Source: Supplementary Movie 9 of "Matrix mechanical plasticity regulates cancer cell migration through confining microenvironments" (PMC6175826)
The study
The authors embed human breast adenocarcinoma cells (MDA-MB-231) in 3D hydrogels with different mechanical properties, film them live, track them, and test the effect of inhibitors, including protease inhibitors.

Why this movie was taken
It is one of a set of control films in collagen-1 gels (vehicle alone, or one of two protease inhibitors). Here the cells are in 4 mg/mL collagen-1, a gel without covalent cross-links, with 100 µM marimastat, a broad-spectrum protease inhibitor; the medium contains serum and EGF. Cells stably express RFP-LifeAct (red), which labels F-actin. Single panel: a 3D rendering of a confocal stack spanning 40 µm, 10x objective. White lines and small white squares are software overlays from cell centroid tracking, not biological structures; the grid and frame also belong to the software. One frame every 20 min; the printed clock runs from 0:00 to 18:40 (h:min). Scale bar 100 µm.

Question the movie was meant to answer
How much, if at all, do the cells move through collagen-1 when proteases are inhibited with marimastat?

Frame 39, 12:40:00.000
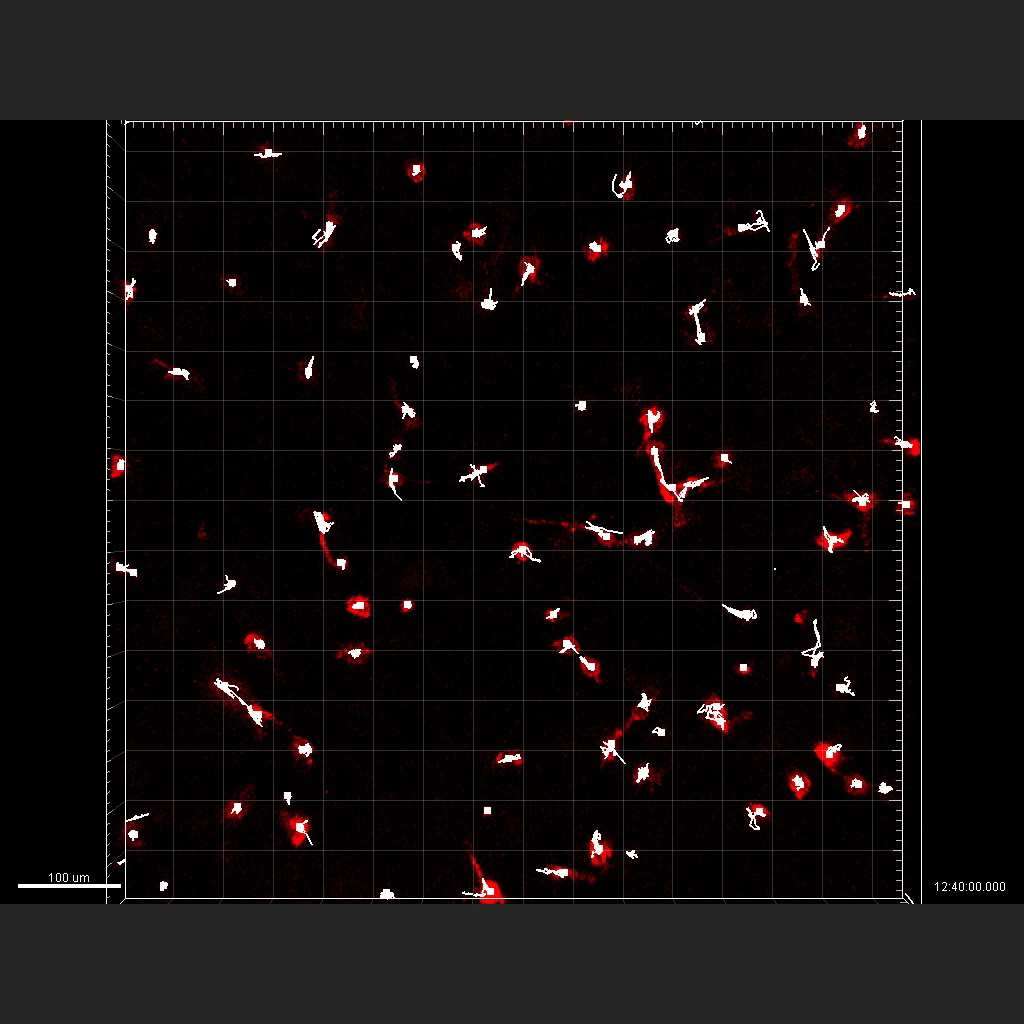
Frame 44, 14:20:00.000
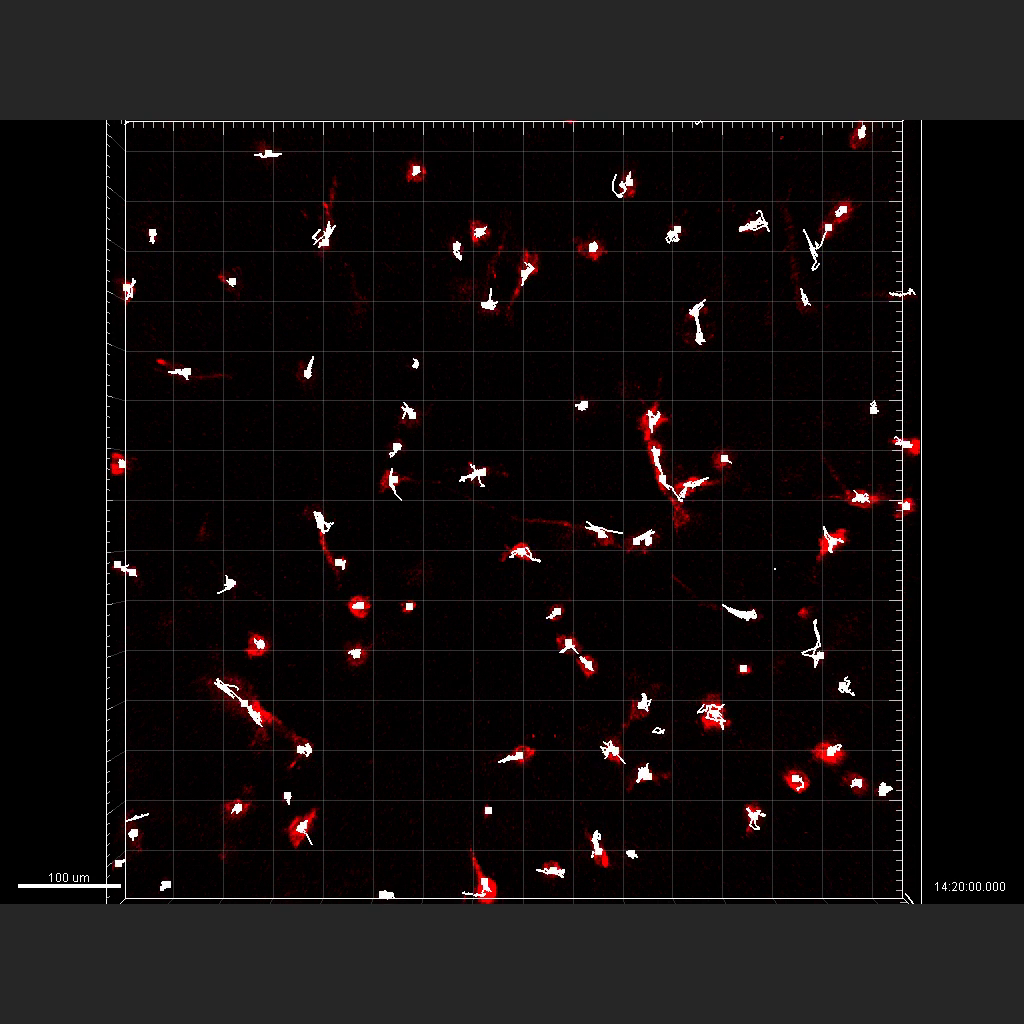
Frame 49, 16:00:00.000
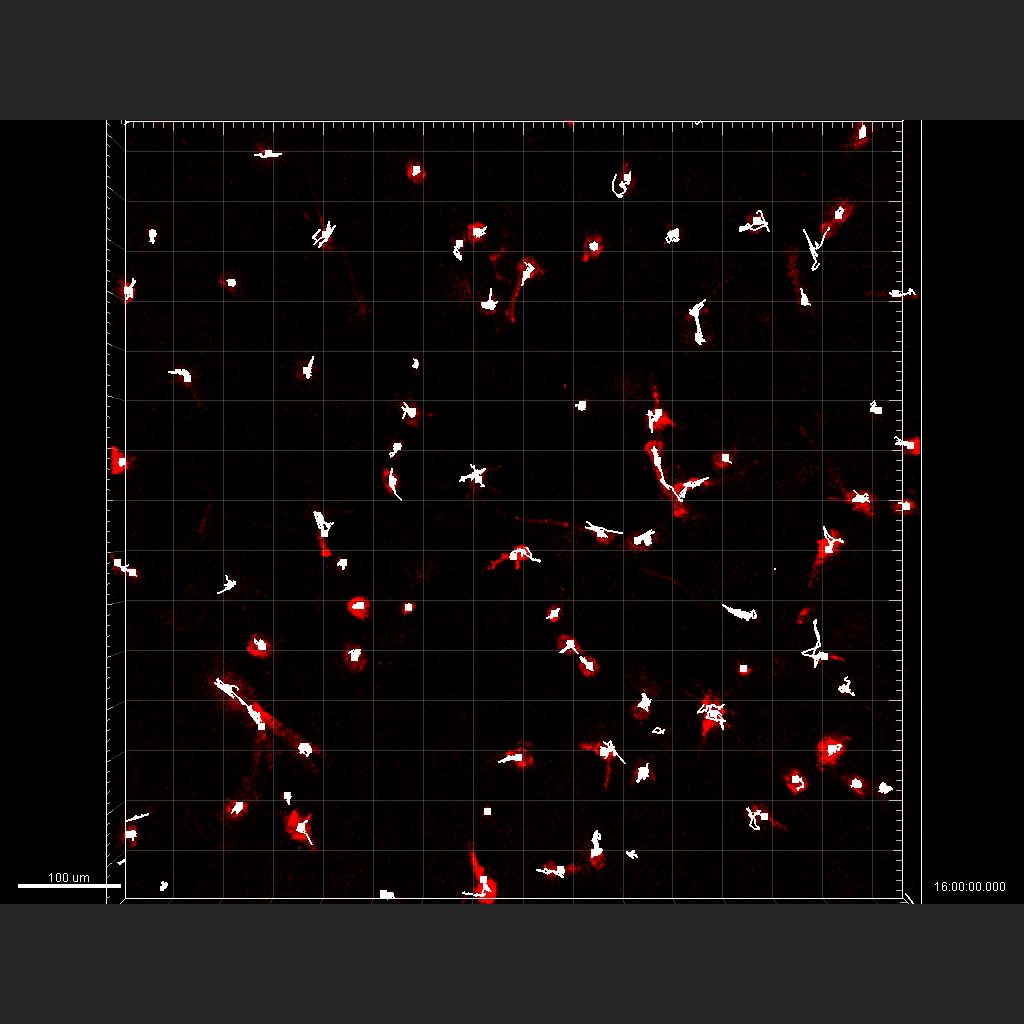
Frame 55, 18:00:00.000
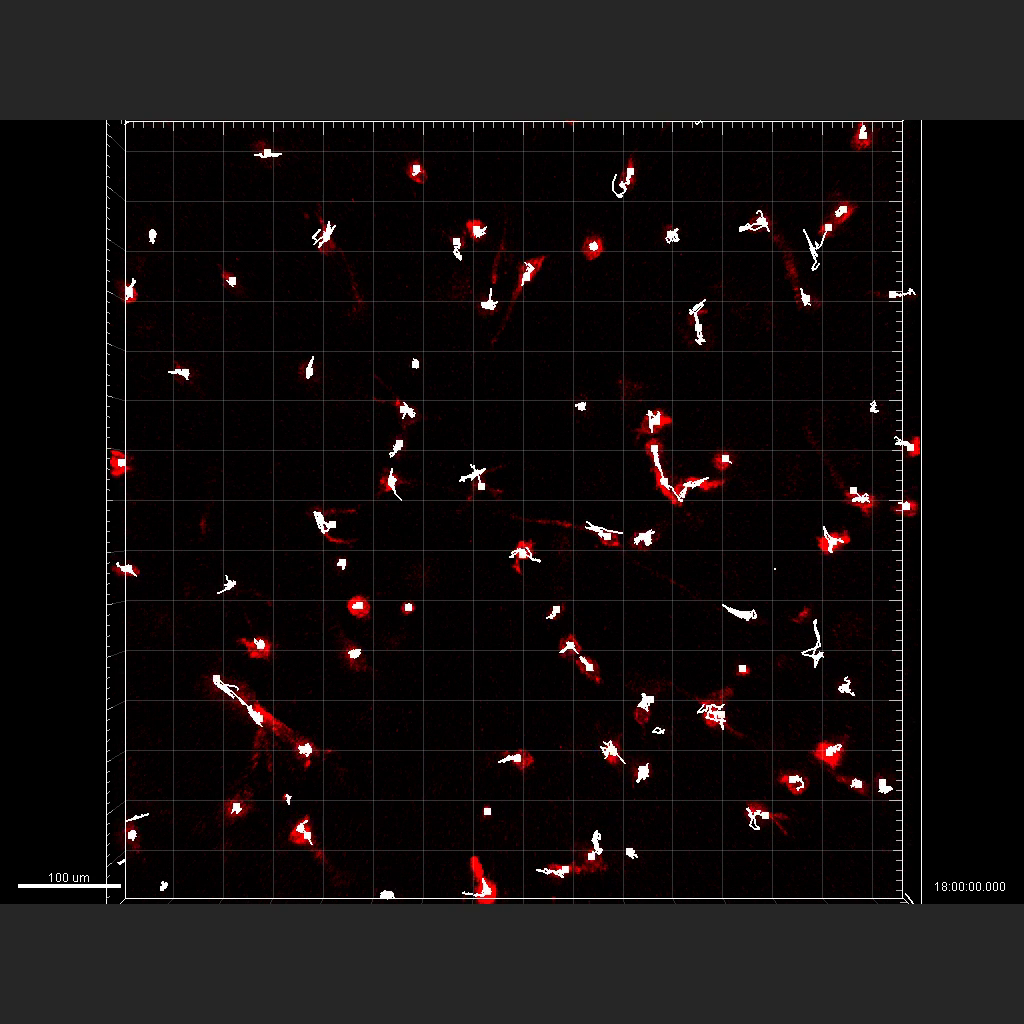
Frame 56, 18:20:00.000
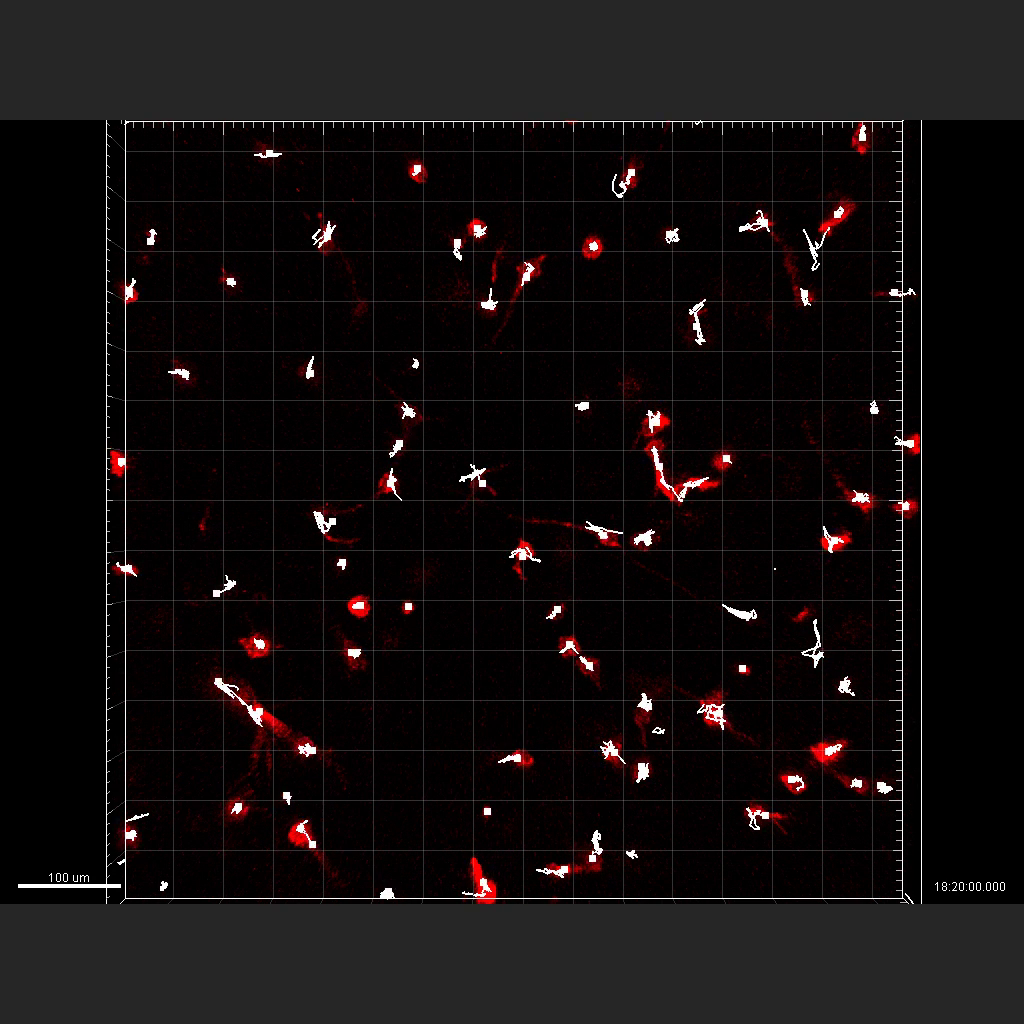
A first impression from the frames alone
With MMPs inhibited, one cell builds an actin-rich shaft to a neighbour, branches from it, and shifts its LifeAct forward by about 55 µm. Seen: a dim cell extends a process from about 11:40. It reaches the neighbour by 14:20, brightens along its shaft, fans out thin branches by 16:00 and persists to 18:20, while signal at the original cell position falls. A faint strand in the same direction may already be present around 8:00. Most other long processes in the field stay thin or collapse. Inference: this could be the one real body translocation without MMP activity, a cell stretched between the matrix and a neighbour, or force-aligned collagen between two cells guiding and stabilizing the shaft. It is one cell, and no nucleus is labelled.

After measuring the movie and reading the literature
Cell arm bridges to neighbour; cell stays put
In one film with matrix-cutting enzymes inhibited, one cancer cell reached toward a neighbour, drew back, then reached along nearly the same line and built a thick, lasting actin-rich arm, but most of the signal at its starting place remained, so this looks like a long protrusion and not a cell that moved.

The tests that would settle this (nucleus, z-stack, membrane and collagen images) cannot be run on the movie, and the case is one event, 1 of 174 screened pairs. Within those limits, the shaft is real and the proposed 55 µm movement is not supported.

LifeAct in the shaft segment rose 16-fold between frames 13-24 and 49-56, while two control cells rose 16% and 35%. Growth began at frames 32-34, was continuous with the neighbour by about frame 42 (13:40), and lasted to frame 56. Branches fanned from its base, and one came to overlie a second neighbour from about frame 48. Real contact in depth is unknown.

The reader's 'faint strand' is a first attempt. A beaded process and a spur from the neighbour nearly met in frames 23-27; then the bead went back about 18 px in one 20 min interval and the gap emptied. The durable shaft later took nearly the same line.

The forward shift fails as stated: the rear lost only 28%, the front gained far more than that, and the shaft's peak stayed at 66-70 px from frame 35. Software markers split and jump between rear and shaft, so this cell's white track is not a path travelled. As a positive control, an object in Movie 8 (GM6001) left its origin almost dark, 18.5 to 0.1, as one marker glided away. Against my reading, the rear did lose 28% and the middle segment rose from 21 to 53; a slow advance may have been under way when filming ended.

Bridges are not confined to marimastat: at least 2 h in 2 of 173 vehicle pairs, 3 of 155 GM6001 pairs and 1 of 174 here (vehicle example). These counts cannot measure a drug effect, and the screen misses some bridges. Protrusions did not significantly favour the nearest neighbour in any of three movies, though all three leaned that way. Guidance by aligned collagen is therefore neither shown nor excluded.

The paper plots unchanged motility with inhibitors in this collagen (Supplementary Fig. 6d) and shows protrusion-retraction cycles in another gel (Fig. 2i). I found no bridges described. The nearest paper opened, on cancer spheroids, reports long, retrying, sometimes bifurcated protrusions with bodies left behind. What remains is a single-cell case that meets a neighbour.

Best reading (inference): an unusually stable protrusion from a cell that largely stayed in place. Two cells overlapping in depth is the main rival.

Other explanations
1. Completed 55 µm translocation: about 4%. Against: static peak, rear retained, markers jump. Partial or early advance: about 10%; for: rear -28%, middle up.
2. Two cells overlapping, or a second in-focus cell appearing beside the dim one: about 15%. For: blurred rear and sharp shaft, two markers at once, total signal not conserved. Against: the shaft grows from a thin process continuous with the rear. Cannot be separated without z.
3. Force-aligned collagen guides and stabilises the shaft: untested, no collagen channel; perhaps 25% as a contributor, not exclusive of the main reading. For: nearly the same line used twice and a spur from the neighbour. Against: protrusions did not significantly favour the nearest neighbour (marimastat 0.44 vs 0.38, n=45, P=0.15; vehicle 0.49 vs 0.45, n=47, P=0.54; GM6001 0.60 vs 0.53, n=30, P=0.12). All three lean toward the neighbour, the test is 2D and its sensitivity was not checked, so it excludes little.
4. MMP inhibition causes such shafts: about 5%; bridges occur in vehicle, but 1/174 vs 2/173 cannot measure an effect.
5. Codec or display artefact: <3%; control cells rose 16-35% against 16-fold.

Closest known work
Nearest opened: PMC10605924 (passages): cancer spheroid cells make 30-100 µm protrusions into collagen that extend and retract at about 25 µm/h, some bifurcated, while bodies stay behind; proteases were inhibited as well. Same: length, retry, body left behind. Differs: spheroids in basement membrane; its authors say single cells in 3D matrix lack such protrusions. Left as new: one single-cell case, meeting a neighbour's spur and thickening on the second try along nearly the same line.
PMC6175826 (source, opened): protrusion-retraction cycles before migration, protease-independent; differs in gel and no neighbour.
PMC4589685 (opened passages): fibre alignment directs protrusions; marimastat halves HT-1080 invasion in aligned 1 mg/ml collagen and confines cells in 2.5 mg/ml. Differs: cell type, density, no pair.
PMC11244807 (opened passages): model of dense aligned tethers between contracting cells; cites fibroblasts growing protrusions toward each other along them. Same geometry; differs: simulation, fibroblasts.
Not opened, abstracts only: PMC7226329, PMC9030013 (tunnelling nanotubes and tumour microtubes), PMC9523704 (stepwise protrusion force).

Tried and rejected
Completed translocation: rejected by the axis kymograph and by a real mover in Movie 8. Display gain or codec refresh: rejected with control cells. Confinement to the inhibitor: rejected, bridges in vehicle and GM6001; effect size untestable. Neighbour-seeking across the field: not significant in 3 of 3 movies, weak test. Uniqueness of a long-lived shaft: a second one at about (310,500)-(345,560) lasted about frames 28-48 and then let go. Not used: a field-wide count of tracks caused by marker jumps gave no output, so I make no claim on how many published tracks are affected; shaft width was unstable because of the overlay.

